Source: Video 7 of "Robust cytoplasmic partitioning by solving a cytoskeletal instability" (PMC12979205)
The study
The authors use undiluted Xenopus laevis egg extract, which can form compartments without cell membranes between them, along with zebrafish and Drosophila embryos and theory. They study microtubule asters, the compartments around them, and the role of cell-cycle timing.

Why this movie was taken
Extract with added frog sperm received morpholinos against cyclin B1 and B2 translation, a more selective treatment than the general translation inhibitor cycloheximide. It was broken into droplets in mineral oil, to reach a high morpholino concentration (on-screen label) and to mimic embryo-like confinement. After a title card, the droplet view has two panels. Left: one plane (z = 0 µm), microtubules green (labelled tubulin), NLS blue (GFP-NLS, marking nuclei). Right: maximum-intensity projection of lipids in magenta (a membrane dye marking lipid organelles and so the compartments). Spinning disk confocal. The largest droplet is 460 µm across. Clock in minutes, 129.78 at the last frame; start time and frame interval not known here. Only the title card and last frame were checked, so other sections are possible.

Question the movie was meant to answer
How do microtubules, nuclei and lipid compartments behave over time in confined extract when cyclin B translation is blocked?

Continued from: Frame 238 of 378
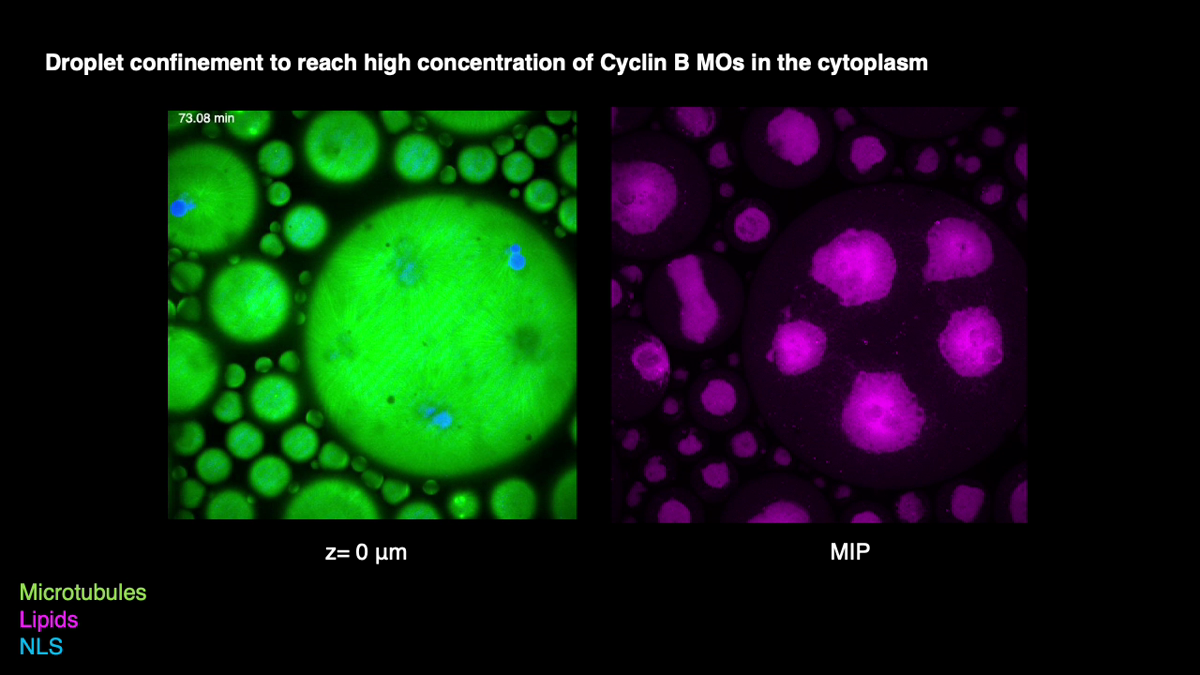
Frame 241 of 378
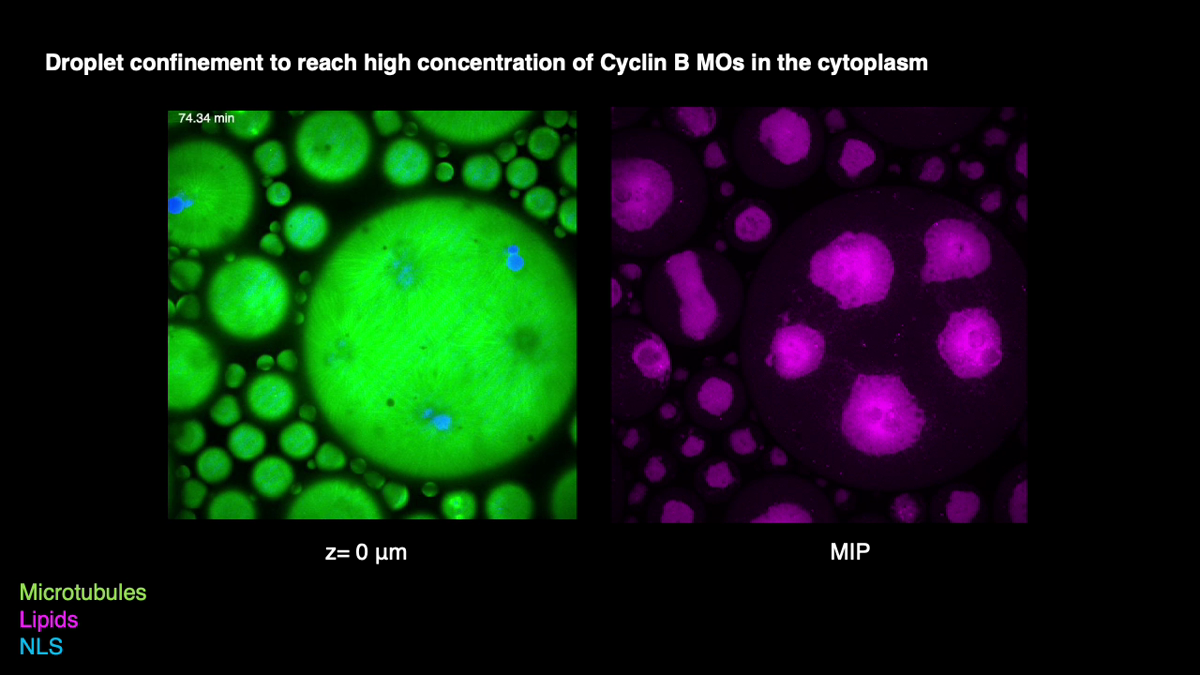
The extract stays in interphase, and its partitioning does not measurably change over this single 1.26-minute step. The five lipid domains in the largest droplet keep their spacing, long microtubules still radiate from their centres, and the lipid bar in the medium droplet persists. Compartment fusion has therefore stalled or become very slow, though so short a step cannot separate the two.

Two asters carry paired NLS bodies: a large and a small round one touch near the upper-right centre, and two lie side by side at the bottom. Their sharp signal indicates nuclei still retaining imported GFP-NLS. The bottom pair is probably two sperm nuclei brought together when that domain's lipid masses fused, since two lipid-free bodies met there at that time. The upper-right domain also began as two lipid lobes, which rounded into one by about 9 min, so its pair may have the same origin; a lobed nucleus or two sperm that started close together remain possible.

Several small droplets shift again, and the upper-left nucleus drifts farther out of the field, probably carried by oil flow.

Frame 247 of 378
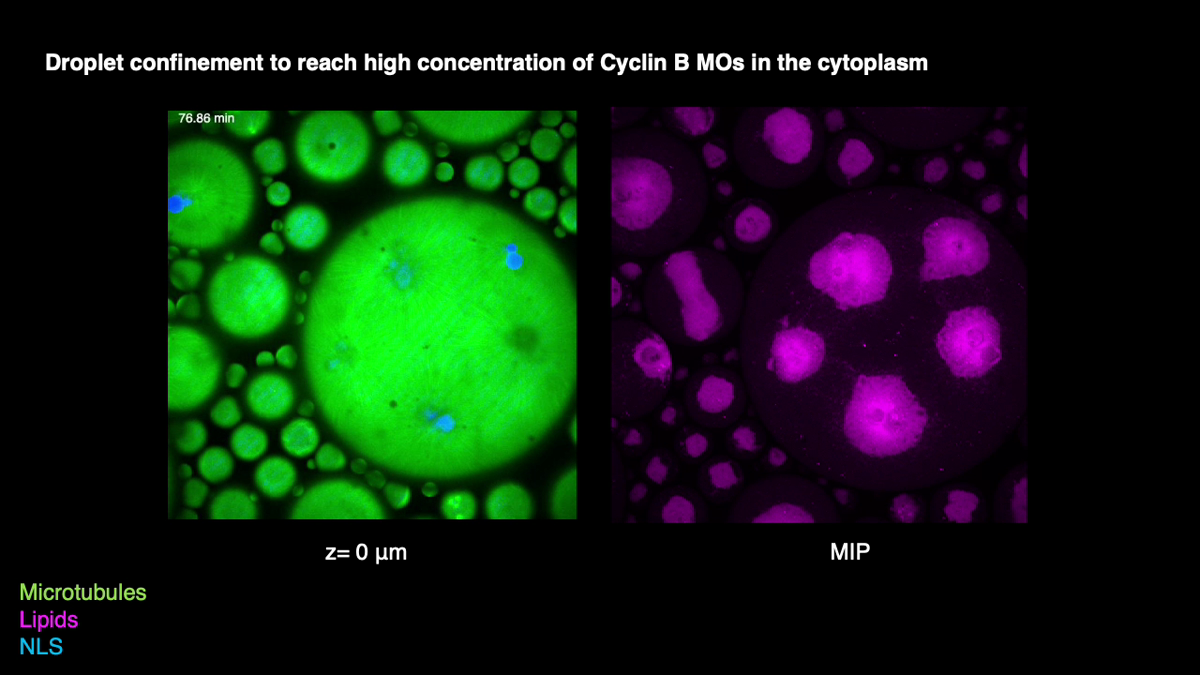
The extract holds its interphase organization for another 2.5 minutes without a visible change in partitioning. The five lipid domains in the largest droplet keep their spacing, with only slight shifts along their ragged edges, and long microtubules still reach the droplet boundary. Dynein transport and microtubule turnover probably continue, but they now maintain the compartments rather than merge them. The medium droplet's lipid bar also remains elongated.

The paired NLS bodies at the upper-right and bottom asters stay sharp and touching, so import-competent envelopes persist there. Two small lipid-poor spots lie near the middle of the bottom domain, roughly where its NLS pair sits, which supports nuclei excluding organelles. The right domain carries a round, lipid-rimmed body at its outer edge. It could be a nucleus outside the single plane, since no compact NLS appears there, or a membrane vesicle; this view cannot distinguish them.

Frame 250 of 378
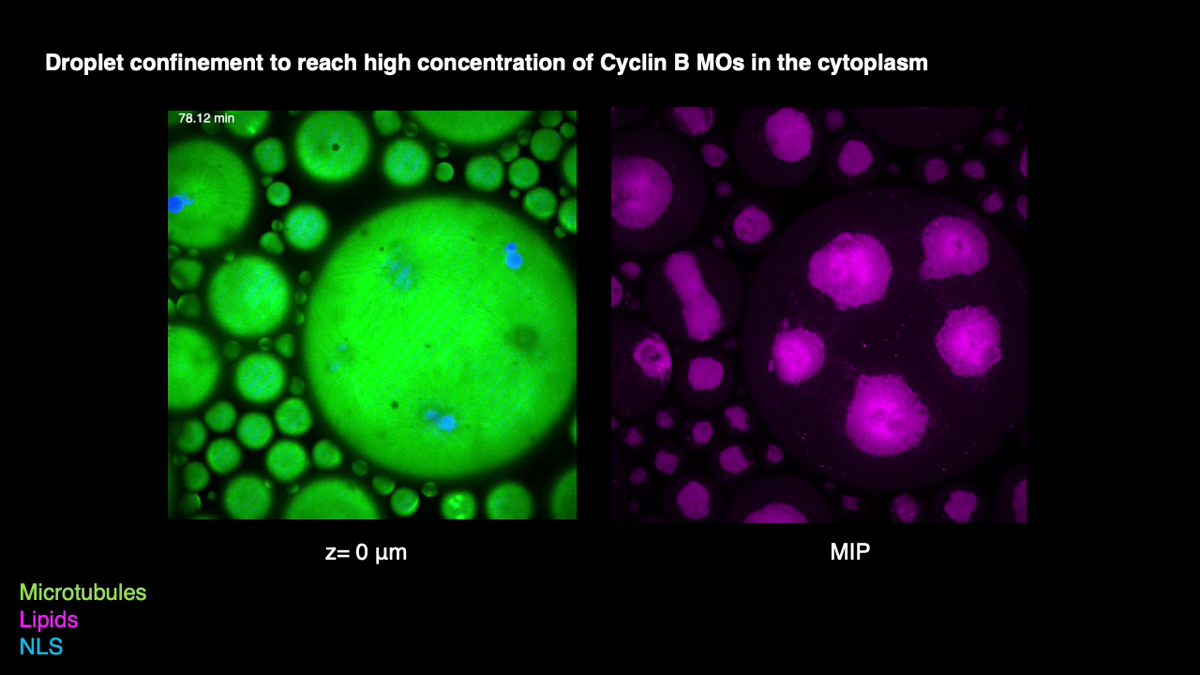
The extract stays in interphase, and no compartment visibly fuses or divides over this 1.26-minute step. The five lipid domains in the largest droplet keep their spacing and the medium droplet's bar stays elongated, extending the plateau. Long microtubules still radiate, and the paired NLS bodies at the upper-right and bottom asters remain sharp, so there is still no sign of mitotic disassembly.

The upper and left asters also hold faint NLS patches in both frames, within microtubule-poor centres. These are probably nuclei lying mostly above or below the single plane, or nuclei that have imported less reporter. If so, at least four of the five domains are organized around nuclei, and presumably around sperm-derived centrosomes, which are not labelled here.

The cluster of small droplets beside the largest one rearranges, each carrying its lipid mass along. That is probably oil flow or repacking, since the compartments inside the largest droplet do not move with it.

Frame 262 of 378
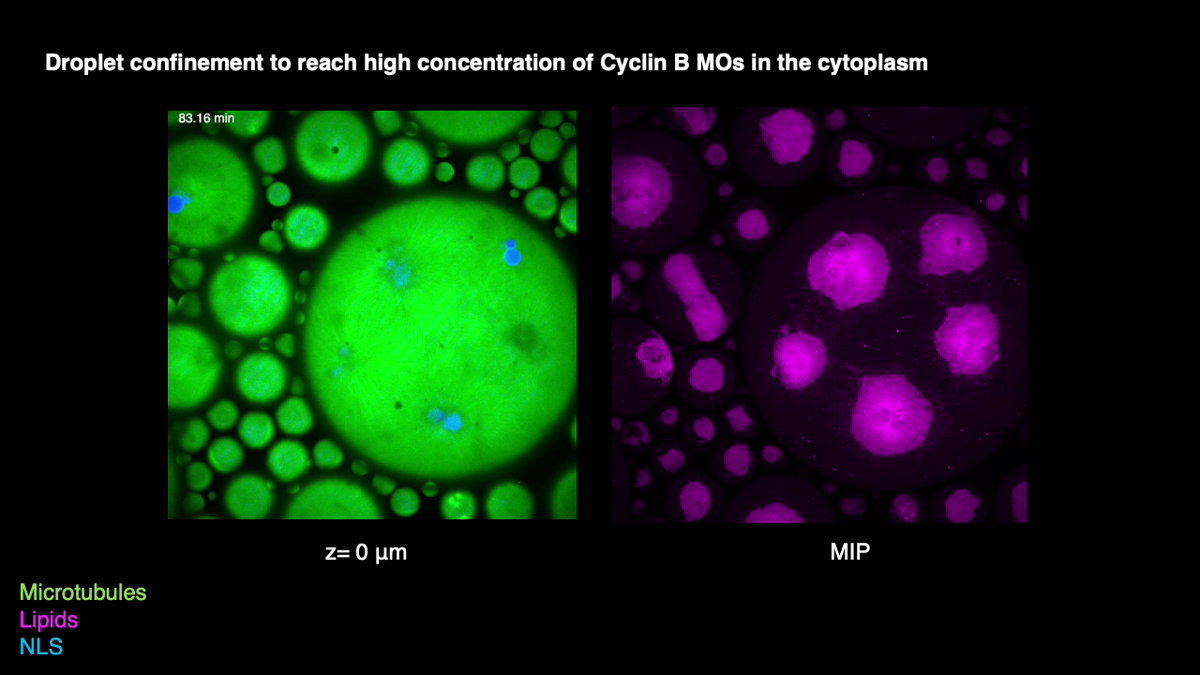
The extract holds its interphase partition for another five minutes: no compartments fuse or divide, and long microtubules still radiate through the largest droplet. Its five lipid domains keep their spacing while their edges change only slightly. Microtubule turnover and dynein pulling probably continue, but they now roughly balance; what keeps neighbours apart, whether distance, evenly matched asters or a boundary between arrays, is not visible here.

Nuclei still retain GFP-NLS. The paired bodies at the upper-right and bottom asters persist, and the left aster's faint patch now resolves as two small spots. That strengthens the case for nuclei there, though a small shift in depth could sharpen them as easily as further import. With no mitotic disassembly by 83 min, the evidence for interphase arrest continues to build. The medium droplet's lipid bar remains elongated, so long interphase has not rounded every compartment.

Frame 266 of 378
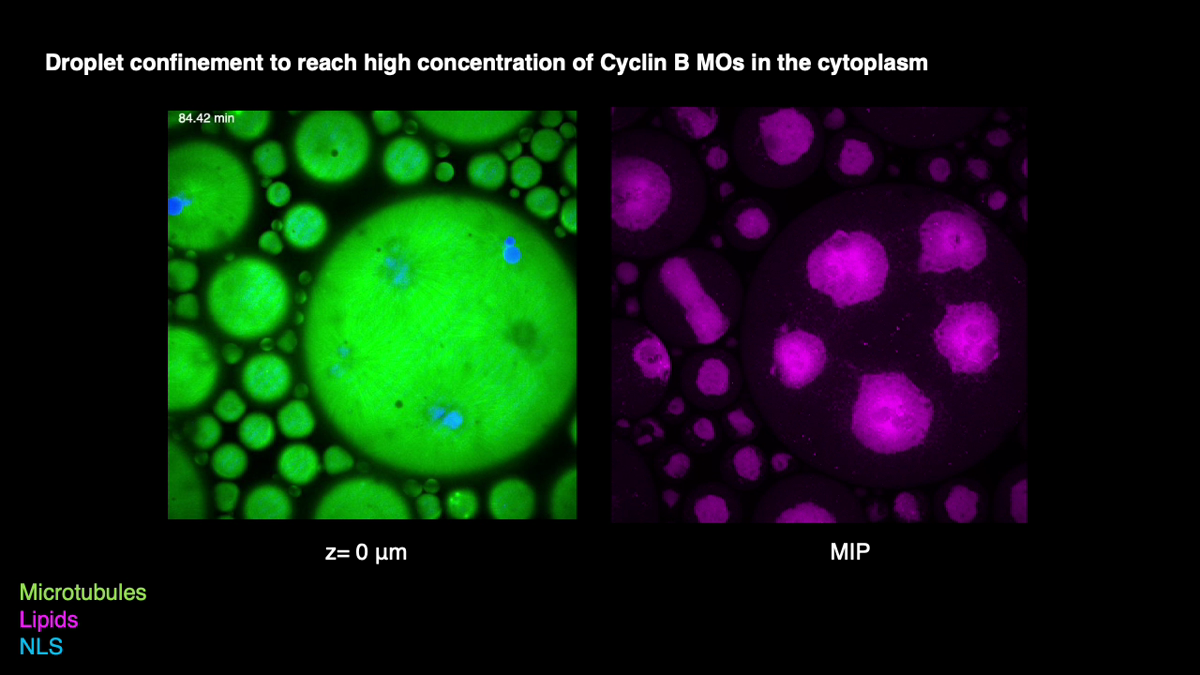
The extract remains in interphase, and its partitioning does not visibly change over this single 1.26-minute step. The largest droplet keeps its five separate lipid domains and its radial microtubules, and the medium droplet keeps its bar. The left aster's two faint NLS spots persist, so they are not one-frame flicker, which modestly supports nuclei there.

The right domain is the exception: its centre is poor in microtubules but has no compact NLS signal in this plane. A nucleus lying above or below is the likely reason, because a compact NLS body was visible at this aster at about 17-20 min, before the domain fused with its neighbour, and its lipids still surround round gaps. Lack of a nucleus is therefore unlikely. Nuclei and dense organelles together probably exclude microtubules from that centre.

Small droplets shift and deform as a larger one enters from the lower-left edge, carrying their lipid masses along. This is probably mechanical repacking in the oil; the domains inside the largest droplet barely move, so it says little about cytoskeletal forces.

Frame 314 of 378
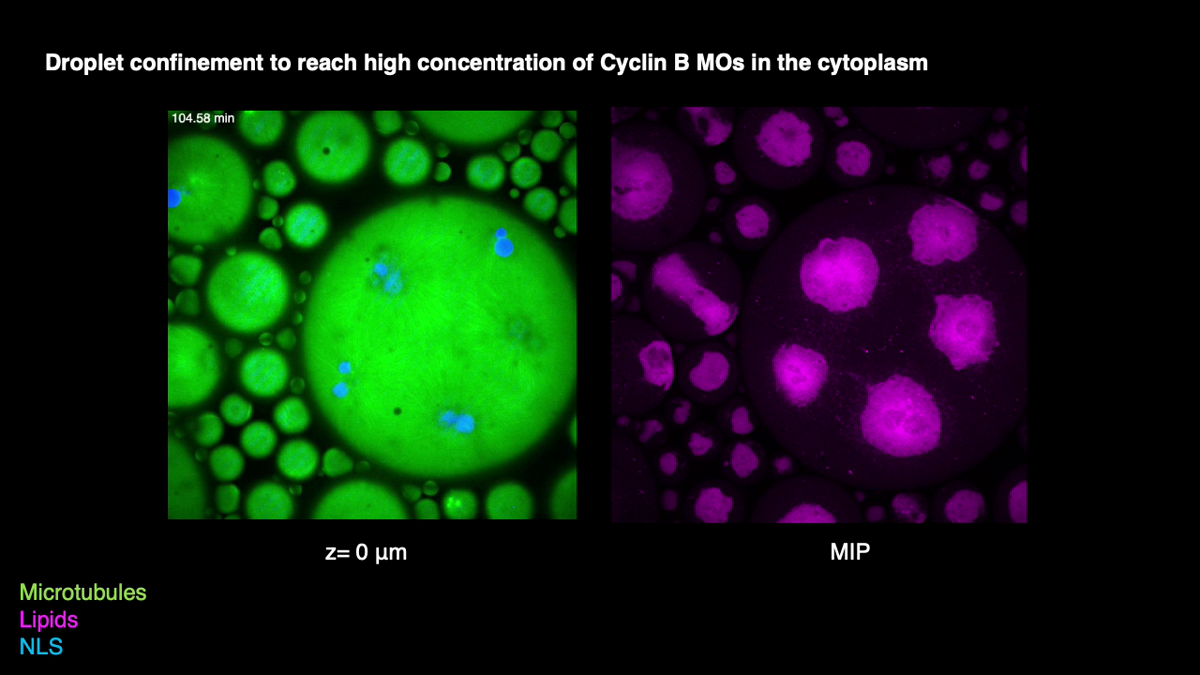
The extract stays in interphase for another 20 minutes, and its nuclei become clearer while its partition holds. Two NLS bodies sharpen and brighten at the left aster, mostly from about 89 to 98 min, and the upper aster's diffuse patch resolves into a compact pair by 104.58 min. The right domain's microtubule-poor centre resolves into two round bodies, the larger with a faint NLS signal. Continued import through intact envelopes probably contributes, although nuclei moving into the single plane would look similar.

Each of the five domains formed from two or more lipid lobes, and each now holds two round nucleus-like bodies, as expected if aster fusion pools nuclei without merging them. Pairs can also predate fusion: the upper-left droplet had two NLS bodies within one of its lipid masses before those masses merged.

The five lipid domains remain separate and microtubule arrays persist, so arrest now looks sustained past 100 min. In the upper-left droplet, two small microtubule foci begin to stand out beside the nucleus, perhaps centrosomes. The medium droplet's bar becomes more uneven, with denser lipid at one end, perhaps because inward transport or aster position is changing there.

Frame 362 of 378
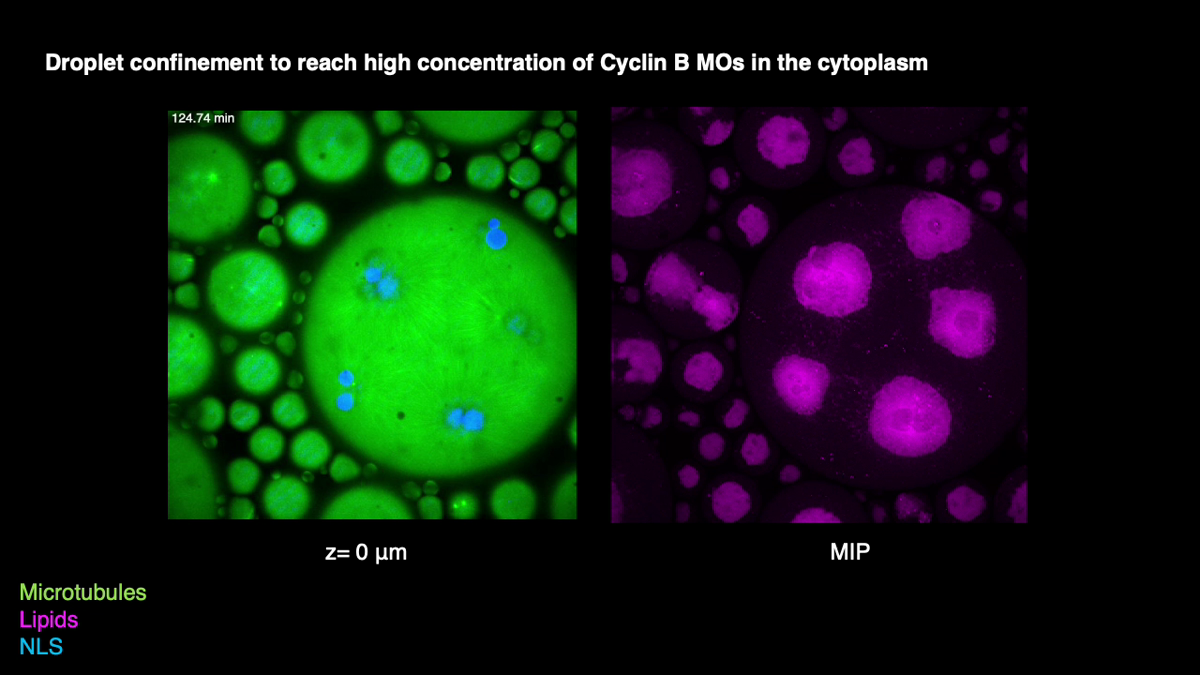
The extract is still in interphase after two hours, and the right domain's nucleus returns to view: NLS signal emerges in the larger of the two round bodies at its microtubule-poor centre, faint at first and clearer by about 121 min. NLS was last compact there at about 20 min, so this is probably a nucleus re-entering the plane and still importing, not a new one. All five domains in the largest droplet therefore hold nuclei. No domains fuse, and microtubule rays look coarser, perhaps from bundling.

Small bright microtubule foci appear as well. One lies against the left domain's nuclei from about 112 min and another beside the right domain's nuclei from about 120 min; the upper-left droplet has had two clear foci since about 112 min, one of them brightening. These are probably centrosomes nucleating more strongly or coming into the plane, without mitotic disassembly around them.

The medium droplet's lipid bar narrows at a waist from about 114 min, leaving a dense end joined to a more diffuse one. A bright focus sits at the edge beside the dense end from about 112 min, so two organizing centres may be pulling lipids apart, but the bridge persists.

The upper-left droplet's nucleus is gone by 124.74 min. Having sat at the field's edge, it probably drifted out of view; local mitotic entry is unsupported, because the lipid mass remains gathered.

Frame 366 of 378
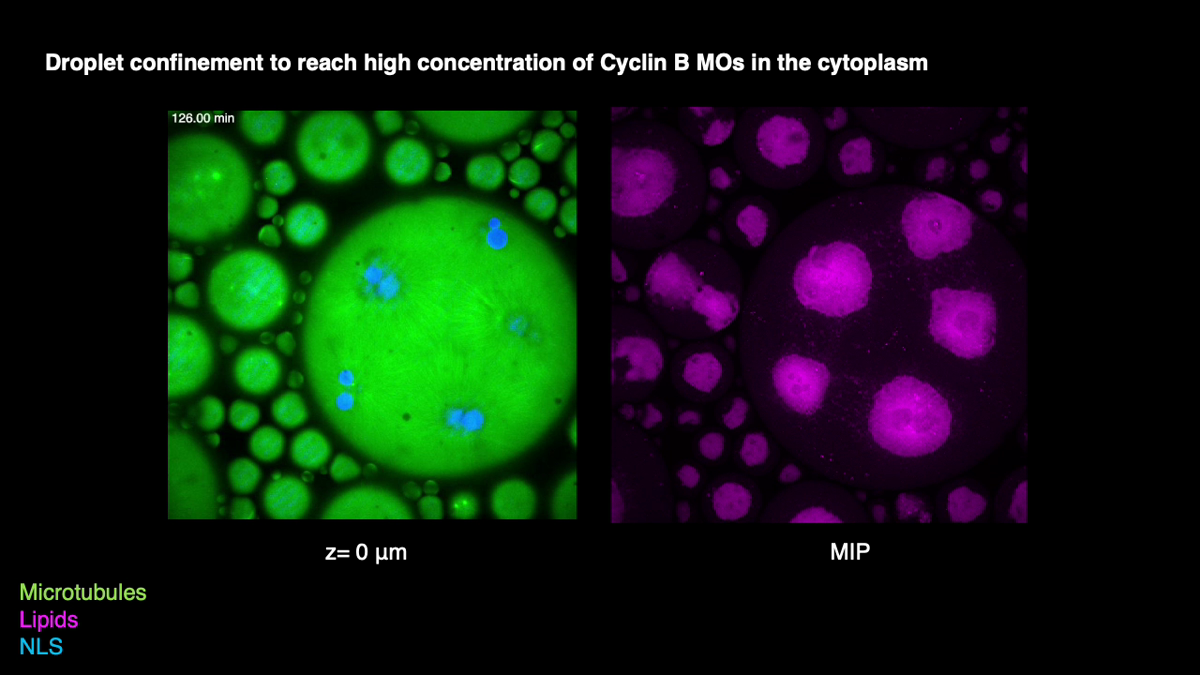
The extract stays in interphase, and its partition does not visibly change over this single 1.26-minute step. The largest droplet keeps its five separate lipid domains and its microtubule rays. NLS signal persists at all five, including the right domain's weak patch, which makes a nucleus there more secure. The left domain's lipids show two small gaps and the bottom domain's two larger ones, matching their paired NLS bodies, so those nuclei still exclude organelles and remain unmerged inside one shared compartment.

The medium droplet's two lipid lobes stay joined at the waist, so any separating pull is slow or balanced.

In the upper-left droplet, the bright microtubule focus and its fainter companion, paired for over ten minutes, persist, and a third faint focus becomes clearer nearby. These could be centrosomes, but a small shift in depth could reveal the third. The lipid mass stays gathered, giving no support for mitotic entry.

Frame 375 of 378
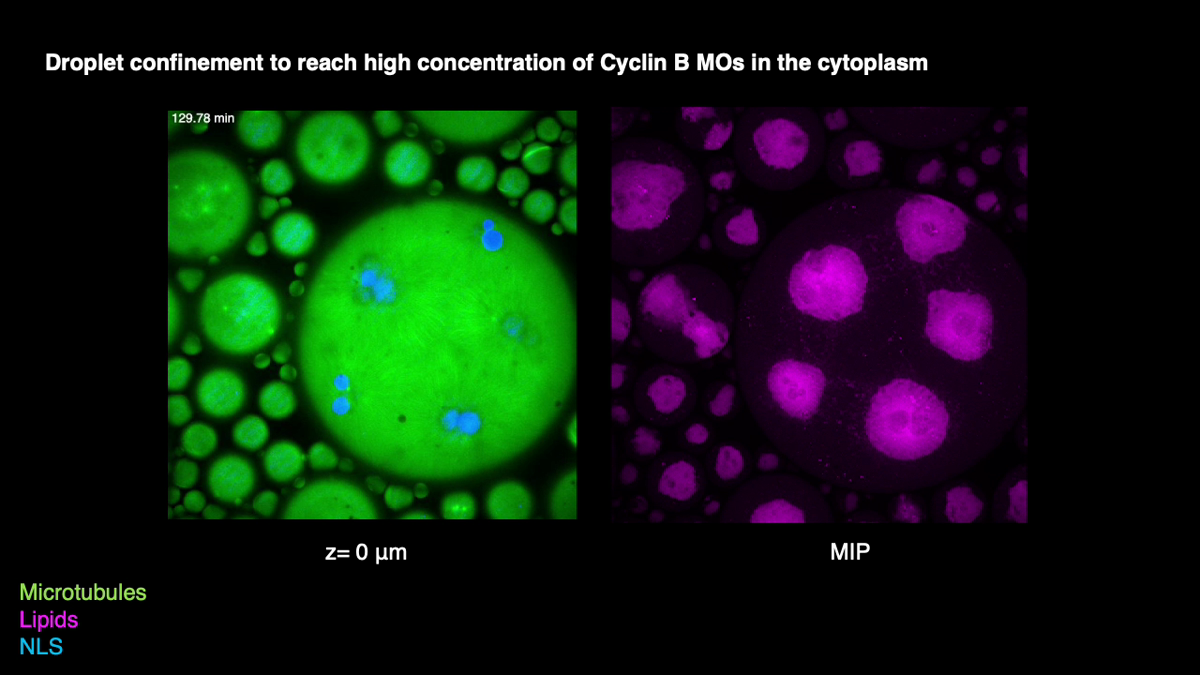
The extract ends the recording, near 130 min, still in interphase. Five lipid domains, their nuclei and microtubule arrays persist in the largest droplet, with no mitotic disassembly. Early fusions were therefore followed by a long-lived partition, so loss of the mitotic reset did not collapse everything into one compartment here.

The upper-left droplet now shows about five microtubule foci, where about three were visible at 126 min. In other work, centrosomes keep duplicating when Xenopus cytoplasm is held in interphase, which could supply several per compartment. A gain of two within four minutes is too fast for new duplication, however. This droplet, with its neighbours, shifts abruptly during the interval and reveals cytoplasm that lay outside the field, so existing centrosomes probably entered the plane or the view. The droplet's lipid mass looks more irregular but does not disperse.

Small bright foci also persist beside nuclei in the largest droplet, where the arrays remain interphase-like, so the foci alone do not signal mitosis. The medium droplet's lower lipid lobe grows more ragged while its narrow bridge holds, perhaps reflecting competing pulls from several organizing centres.

